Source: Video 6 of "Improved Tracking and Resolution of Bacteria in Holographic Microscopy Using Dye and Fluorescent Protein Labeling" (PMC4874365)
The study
The authors use a high-resolution off-axis digital holographic microscope (100x, 0.7 NA objectives, 405 or 488 nm laser) to image live bacteria and microalgae with and without dyes or a fluorescent protein, and test what labelling does to image contrast and to the cells.

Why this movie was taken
It shows a culture of Bacillus subtilis (rod-shaped, with multiple flagella) incubated with NanoOrange, a protein-binding dye, then washed into motility medium and imaged at room temperature. A companion movie shows an unlabelled culture. This is a single grey-scale panel of images reconstructed from holograms; it is not fluorescence, so brightness does not report dye directly. Whether it is amplitude, phase or a filtered version is not stated. Ripples around objects are probably diffraction or interference fringes. No clock or scale bar is printed; frame interval and scale are not stated for this movie.

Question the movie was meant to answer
What do the cells in a NanoOrange-treated culture look like, and how, if at all, do they move?

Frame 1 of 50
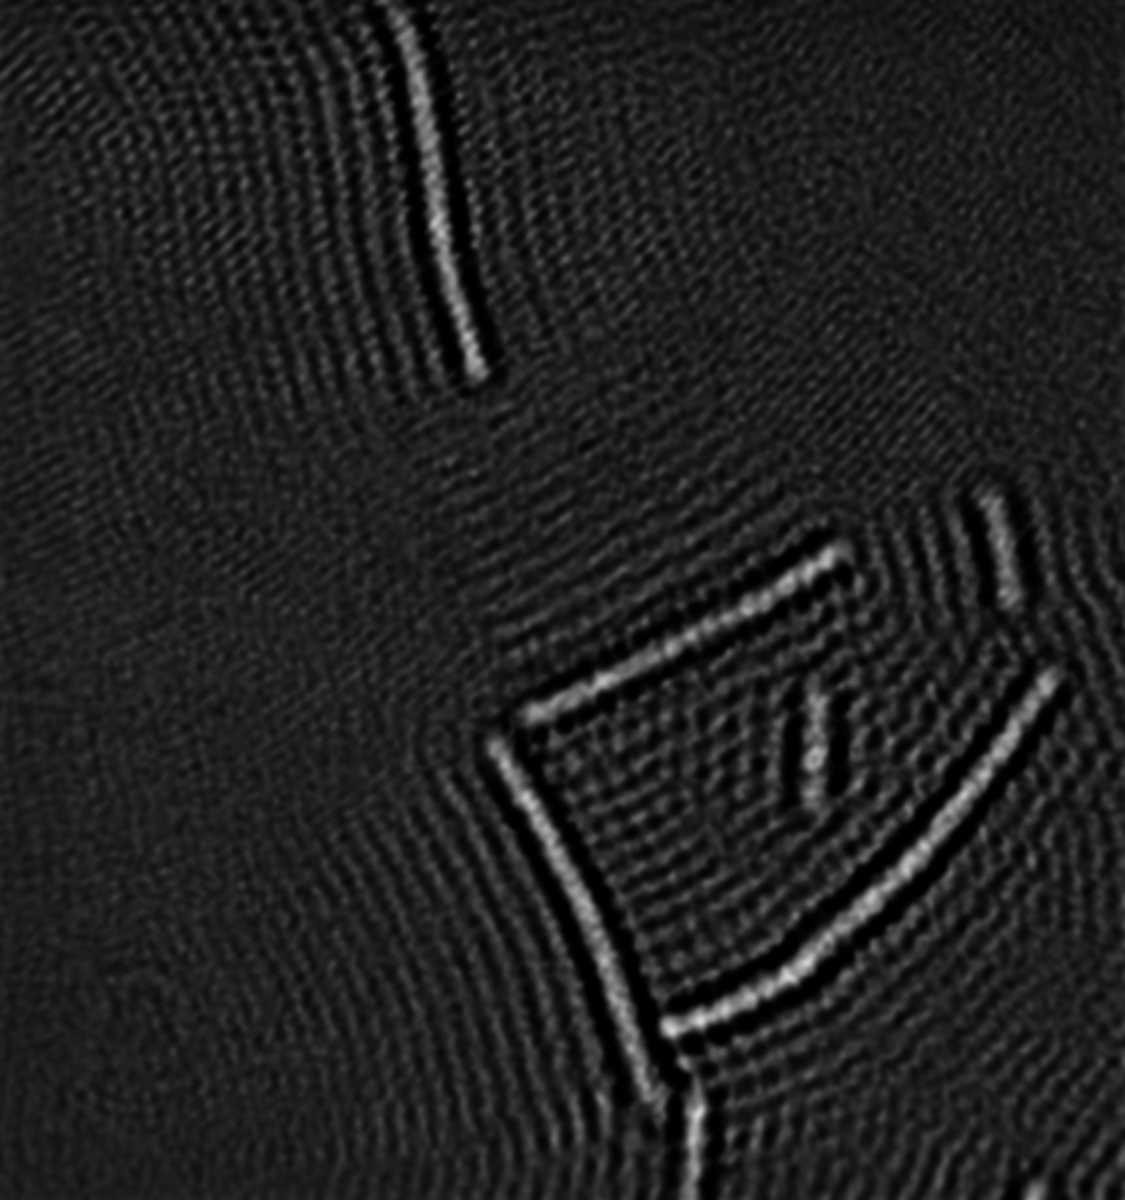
Bacillus subtilis is a rod that elongates along its side walls and divides by septation; autolysins then cut the shared wall so that sisters can part. In other studies, cultures mix separated motile cells with sessile chains, because one regulator, SigD, switches on both the flagellar and the autolysin genes (PMC13277317). Motile cells carry flagella over the cell body, and ion-driven motors bundle them for runs or splay them for tumbles. NanoOrange binds protein, so it could coat the surface and flagella; the movie asks what treated cells look like and whether they still swim.

At this moment the culture is dominated by long, gently curved filaments, about three to five times the length of the two short rods near them. They are probably chains of unseparated cells, though undivided filaments are possible, since no septa can be made out. Several lie nearly end to end at sharp angles, but the two at the corner are separated by a gap slightly wider than a cell. Sisters hinged at a partly split septum should touch, so close neighbours are likelier, although the dark fringe round each body could hide a thin link. The short rod between the filaments has weaker, patchy contrast with a ringed spot, which may reflect its depth or a change inside it. No flagella are resolved, and one frame cannot show motility or whether the dye caused the elongation.

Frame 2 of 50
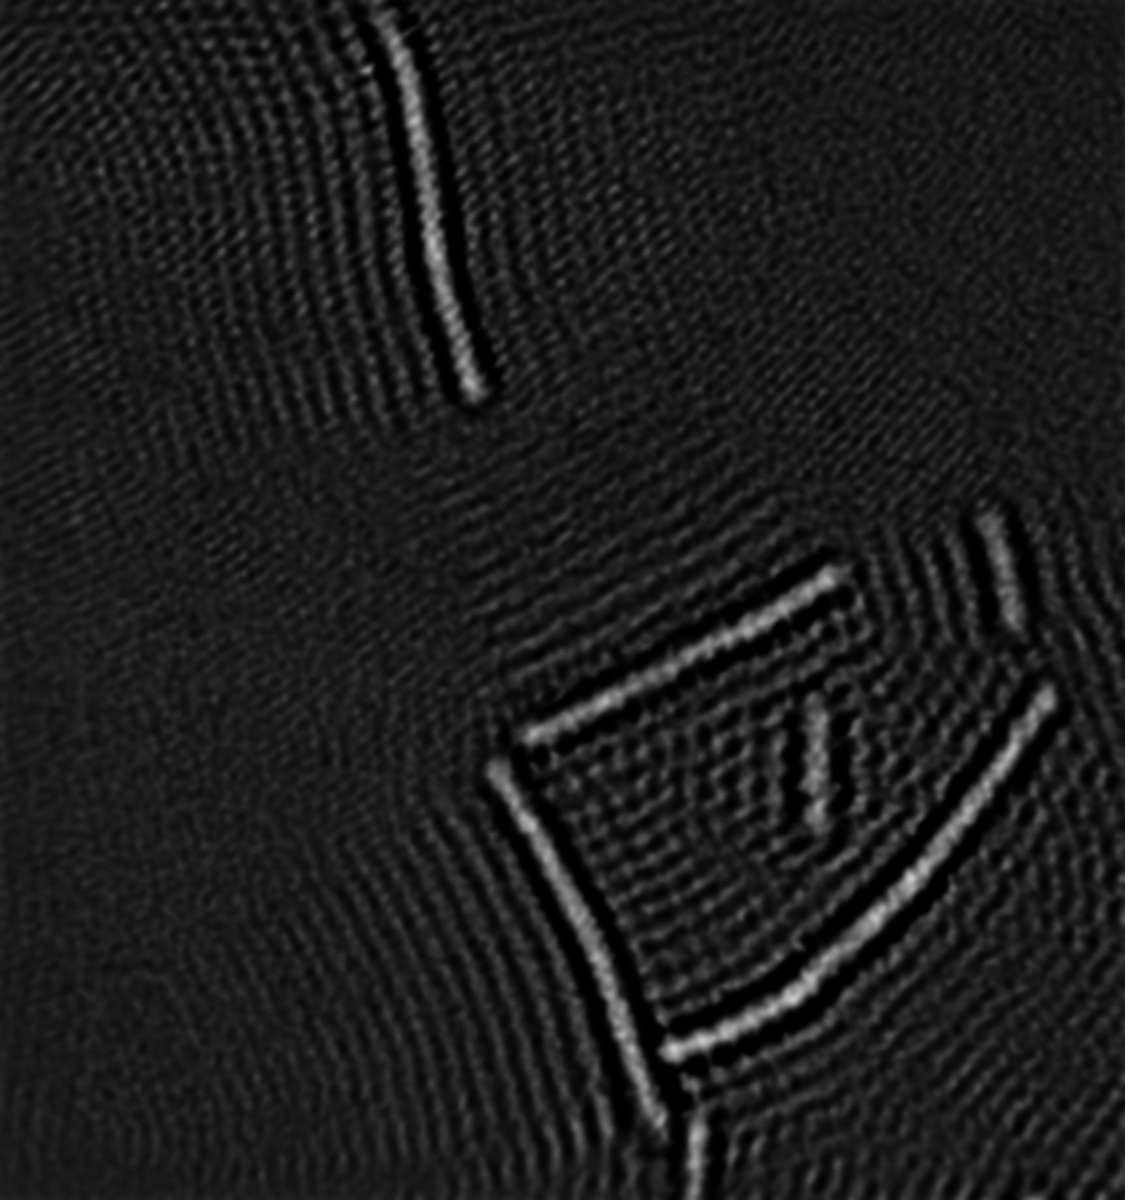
The cells are being carried together rather than swimming. Every filament and both short rods shift in nearly the same direction by a similar small amount, a little under one cell width, while keeping their curvature and, closely, their spacing. Flagellar propulsion would probably send each cell along its own long axis at its own speed, but here cells lying at very different angles share one displacement, much of it sideways to some of their bodies. Slow flow of the medium is the likeliest cause, though stage drift would look the same. Small differences between cells are compatible with uneven flow or Brownian motion. One interval cannot say whether their flagellar motors are stopped, or whether the dye is responsible.

The angled, end-to-end neighbours keep their arrangement, which fits hinged sisters but also separate cells drifting together. The ringed spot in the short rod between the filaments is no longer distinct, so it was more likely an interference effect than a stable internal body.

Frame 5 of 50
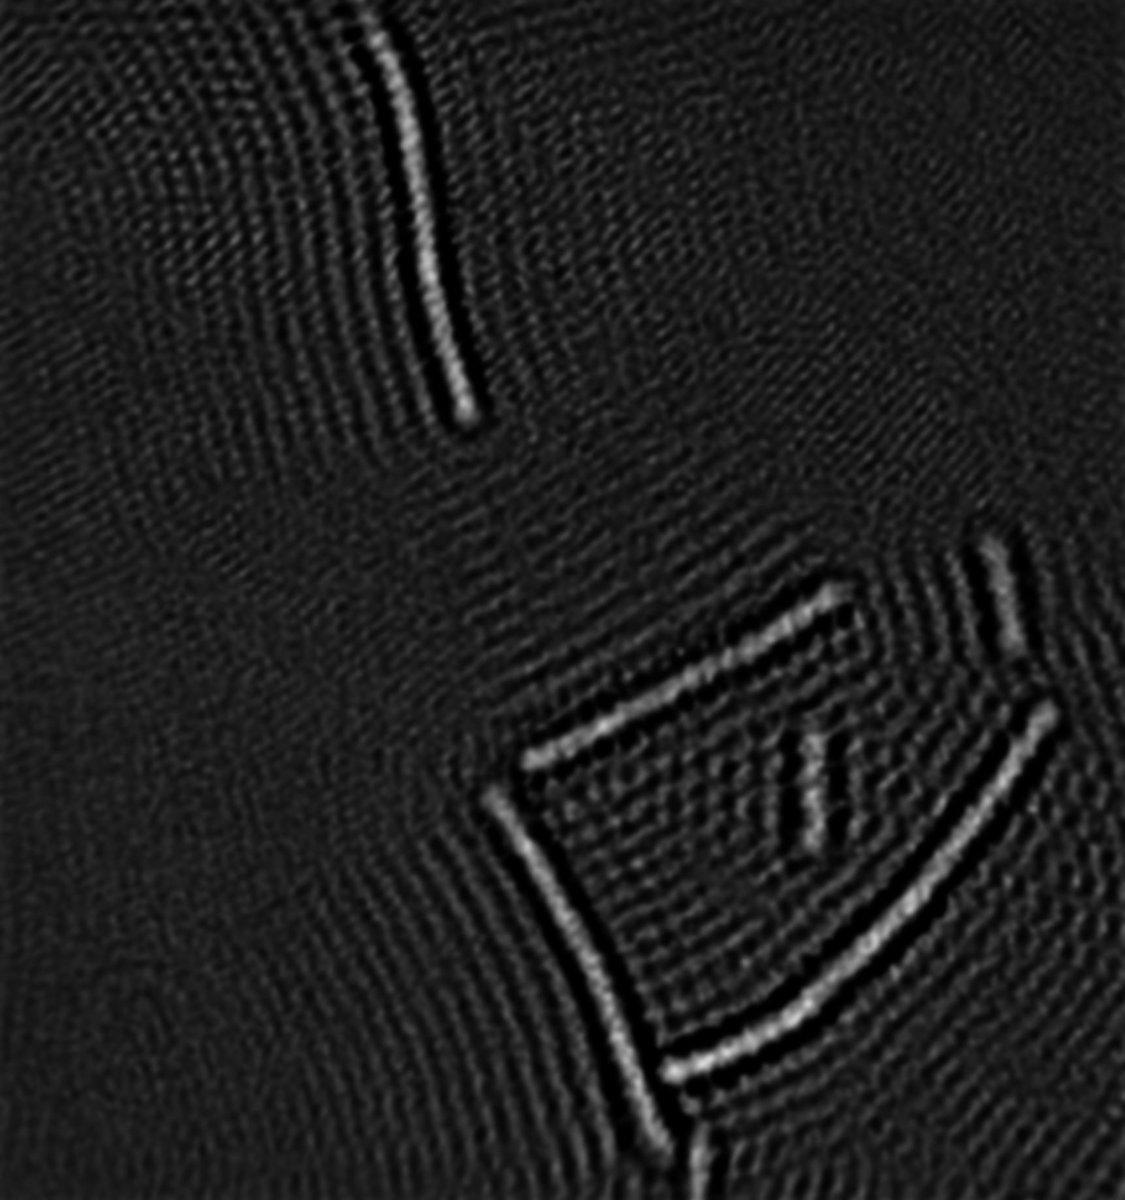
The cells are still being carried passively, with no sign of swimming. All of them move about one cell width in nearly the same direction, whatever way they point, and no rod runs, reverses or tumbles. The brief shared standstill partway through is probably a repeated frame, since cells and fringes barely change.

The displacements are not identical: the long filament lying apart from the group also slips slightly sideways, and the one meeting the two angled filaments from the side of the short rods lags behind its neighbours. Stage drift alone would move everything equally, so slow, uneven flow is now likelier, with Brownian motion added. The upper angled filament turns by a degree or two and its corner gap may widen slightly, which fits a loose hinge or two separate cells.

The filaments keep their curvature, as expected of a stiff peptidoglycan wall. The short rod between them looks slightly shorter, perhaps from tilting, but its contrast is too weak to be sure.

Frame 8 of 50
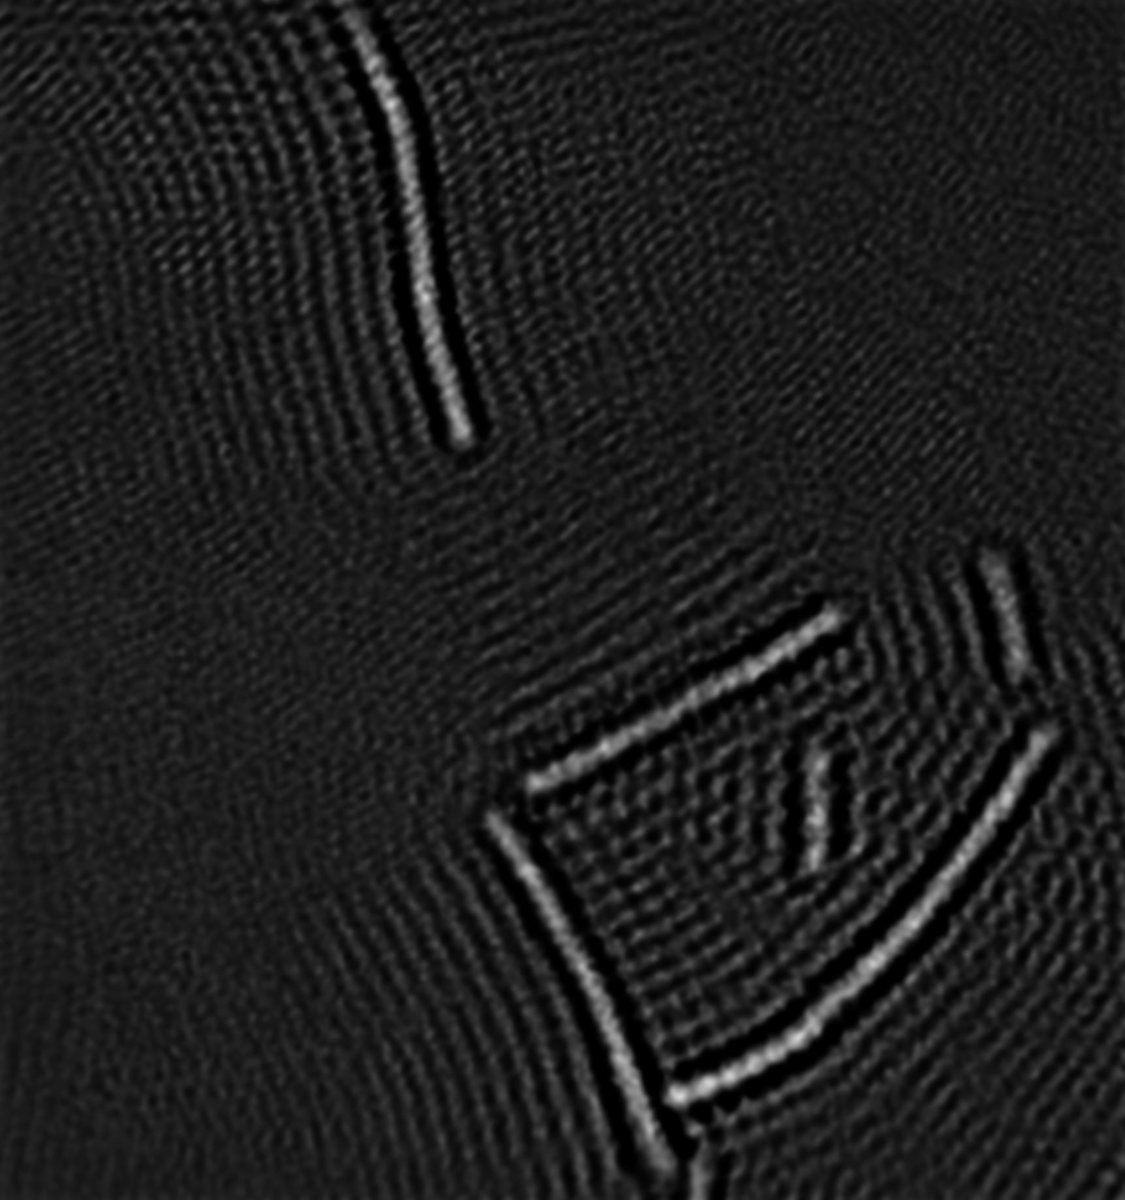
The cells go on drifting passively, and none shows a sign of swimming. After another shared standstill, probably a second repeated frame, filaments and rods alike move about one cell width in the same direction as before. A working flagellar bundle would probably give each cell its own heading and speed, yet this motion takes one angled filament mostly sideways and its partner more nearly lengthwise. Their motors may be off, their flagella absent or impaired, or their thrust too weak for such long bodies; the movie cannot separate these or blame NanoOrange.

The two angled filaments keep their corner gap and angle, so the possible widening noted earlier has not continued. That fits attached sisters, but a shared drift could also preserve it. The short rod between the filaments may tilt by a few degrees, as Brownian rotation turns short bodies far more readily than long ones, though its contrast is weak. It does not shorten further, so the earlier change was probably not real.

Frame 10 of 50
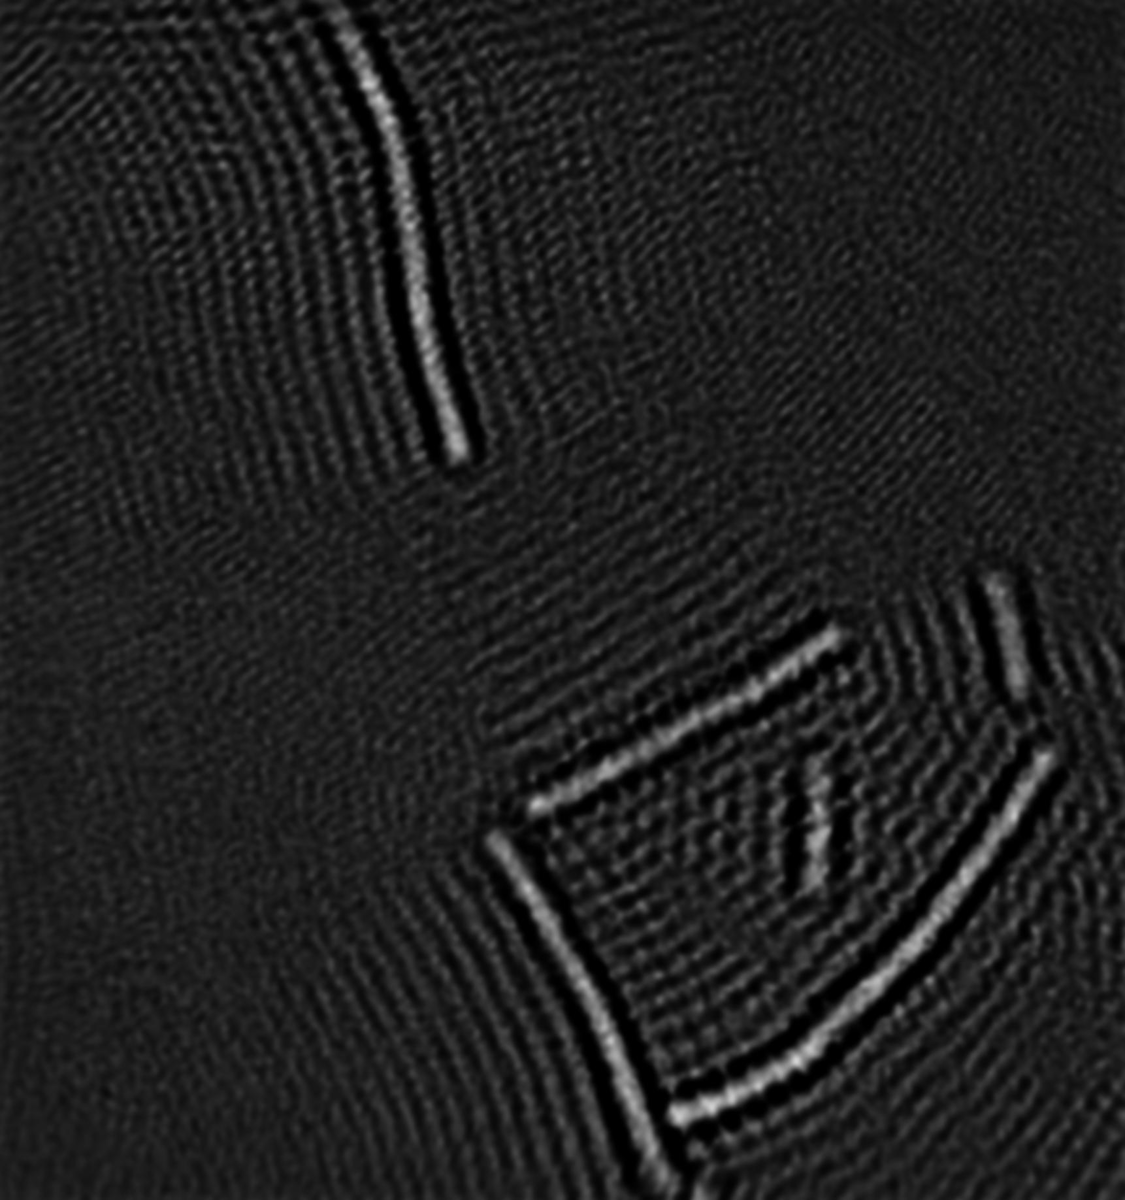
The cells are still carried passively by what is probably slow flow, and again none swims. Over two similar steps, the grouped filaments and short rods move a little under one cell width in a shared direction, broadside for the upper angled filament but nearly lengthwise for the short rod outside the group. The isolated filament again travels less far and slips sideways. Because its difference from the group does not follow its long axis, local flow explains it better than weak flagellar thrust, and its persistence counts further against pure stage drift.

The angled pair keeps its corner gap, so a hinge between sisters remains possible but untested. The two longer filaments facing the weak short rod hold their angles to within half a degree, so flow is not visibly turning them in this interval. That rod looks more kinked and patchy, but its contrast overlaps its neighbours' fringes, so this is not evidence of a septum or damage.

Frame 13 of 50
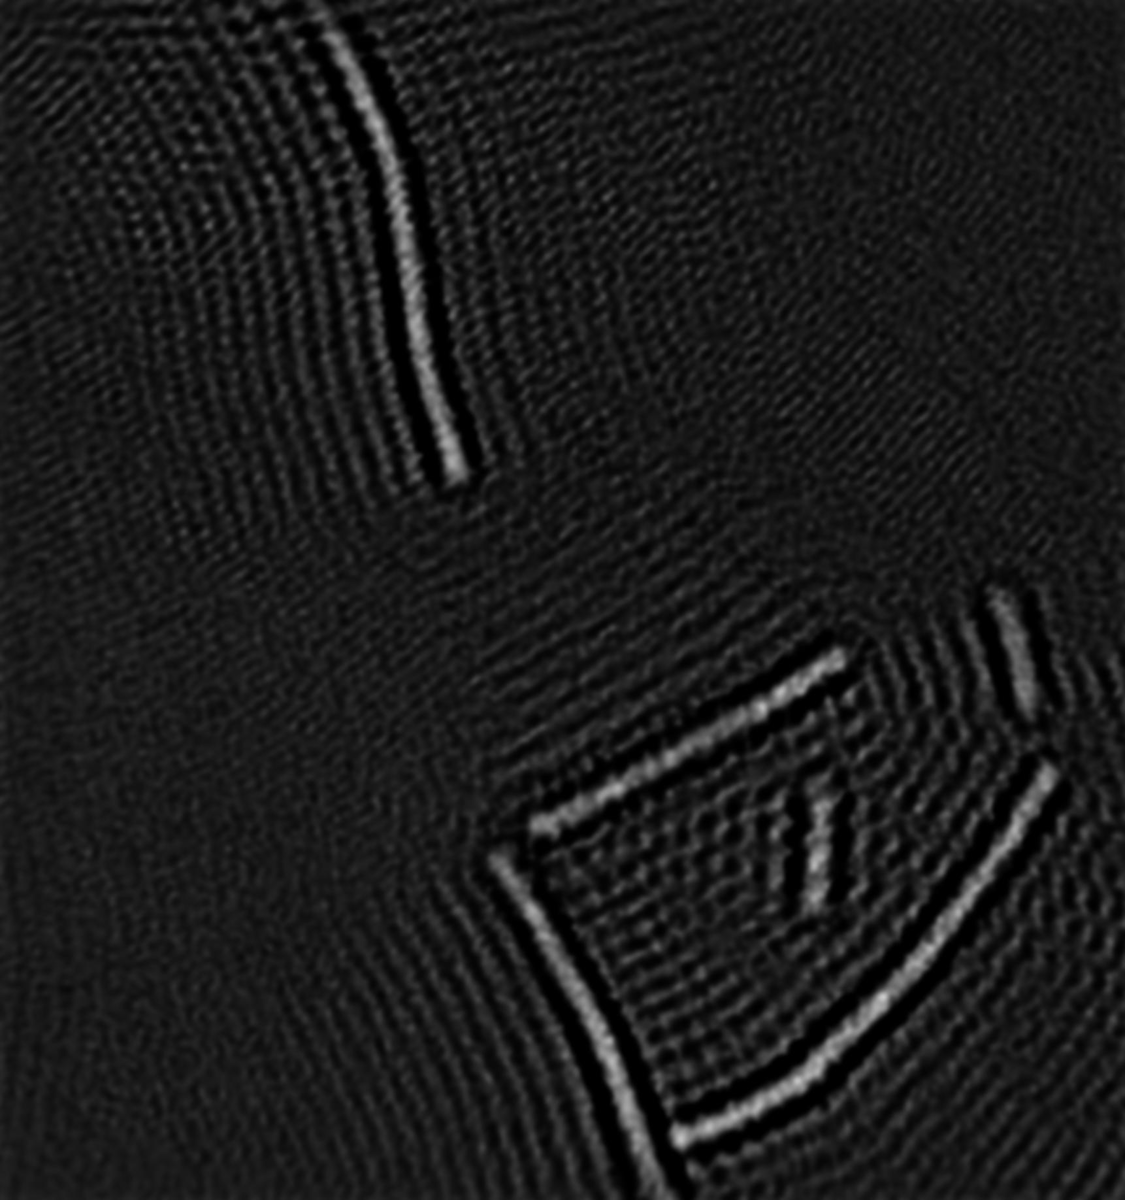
The cells are still drifting passively, and again none swims. After another shared standstill, which fits a repeated frame better than a pause by the cells, all of them resume moving together by about one cell width, whatever way they point. The isolated filament now travels nearly as far as the group, mostly along its length. This is not good evidence of propulsion, because the upper angled filament covers a similar distance largely broadside. The isolated filament also keeps a small sideways slip relative to the group, so slow, uneven flow still fits better than stage drift alone. Its lag in the earlier notes was therefore not a fixed difference.

The angled pair keeps its corner gap and angle, which again suits both hinged sisters and separate neighbours moving together. The weak short rod looks straighter than before, so its kink was probably interference rather than bending or septation. The filaments show no visible growth, division or separation.

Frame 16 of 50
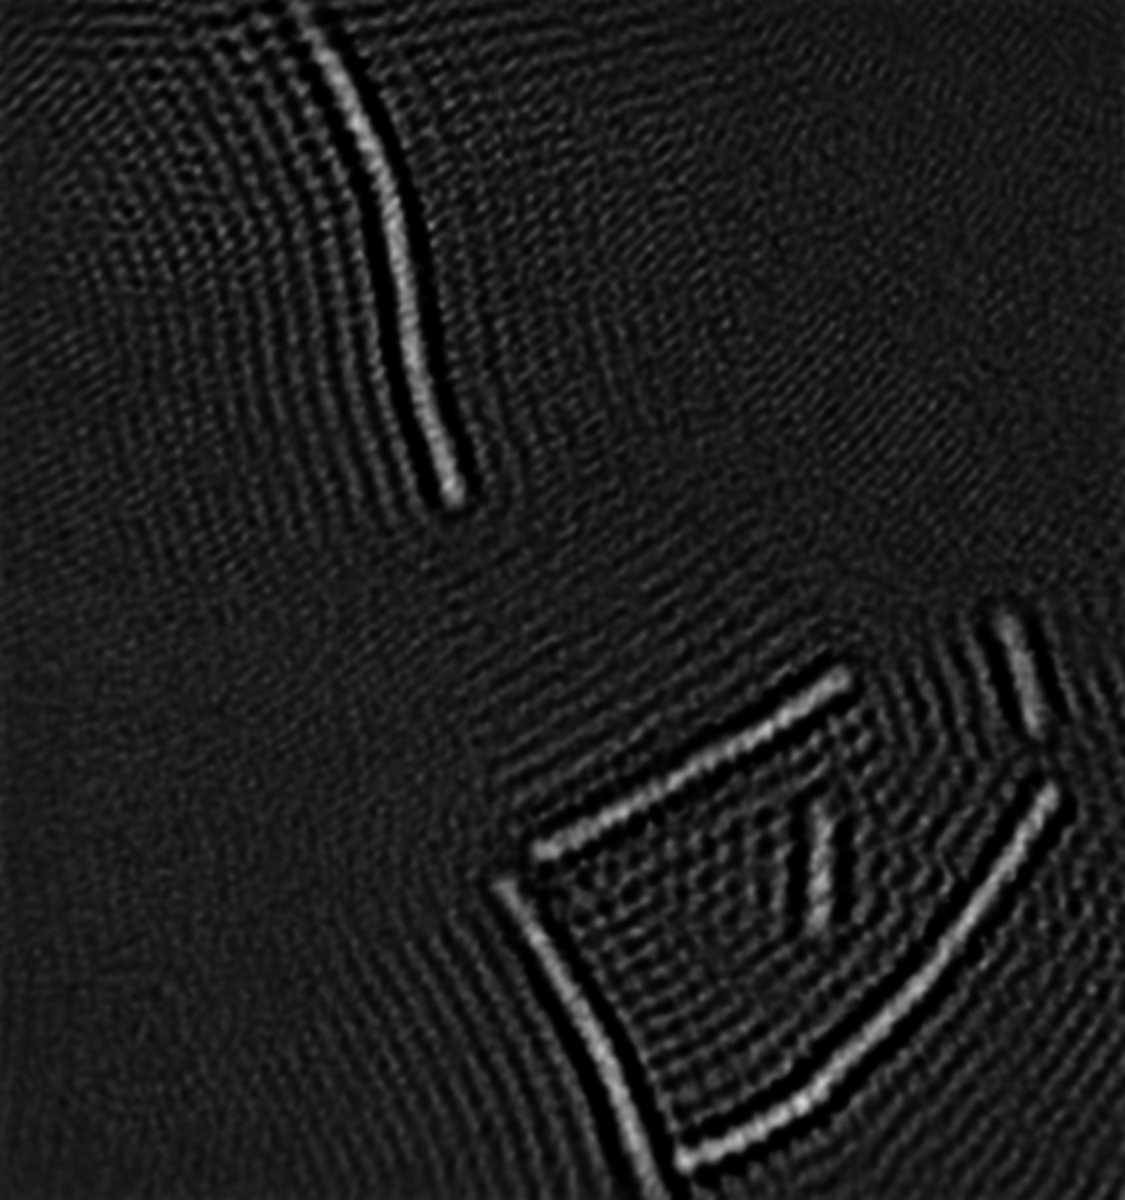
The cells remain passive, and flow of the medium still explains their movement best. After one more shared standstill, which again fits a repeated frame, the grouped filaments and both short rods move about one cell width together. The isolated filament goes nearly as far but keeps its slight sideways slip relative to them.

The short rods are the useful test here, because single cells are the form most often motile in other *B. subtilis* cultures. Neither runs ahead of the filaments or reverses. The rod outside the group has, however, been sliding sideways past the end of the facing filament, by nearly one cell width since the start, and has turned by about four degrees. Flagellar thrust would push a rod along its axis, so a slow sideways slip with a gentle turn fits uneven flow better than swimming, and it rules out stage drift alone. At this size viscosity stops a cell almost at once when thrust ends, so the drift cannot be coasting from earlier swimming.

The angled pair keeps its gap and angle, and no filament visibly bends, grows or divides.

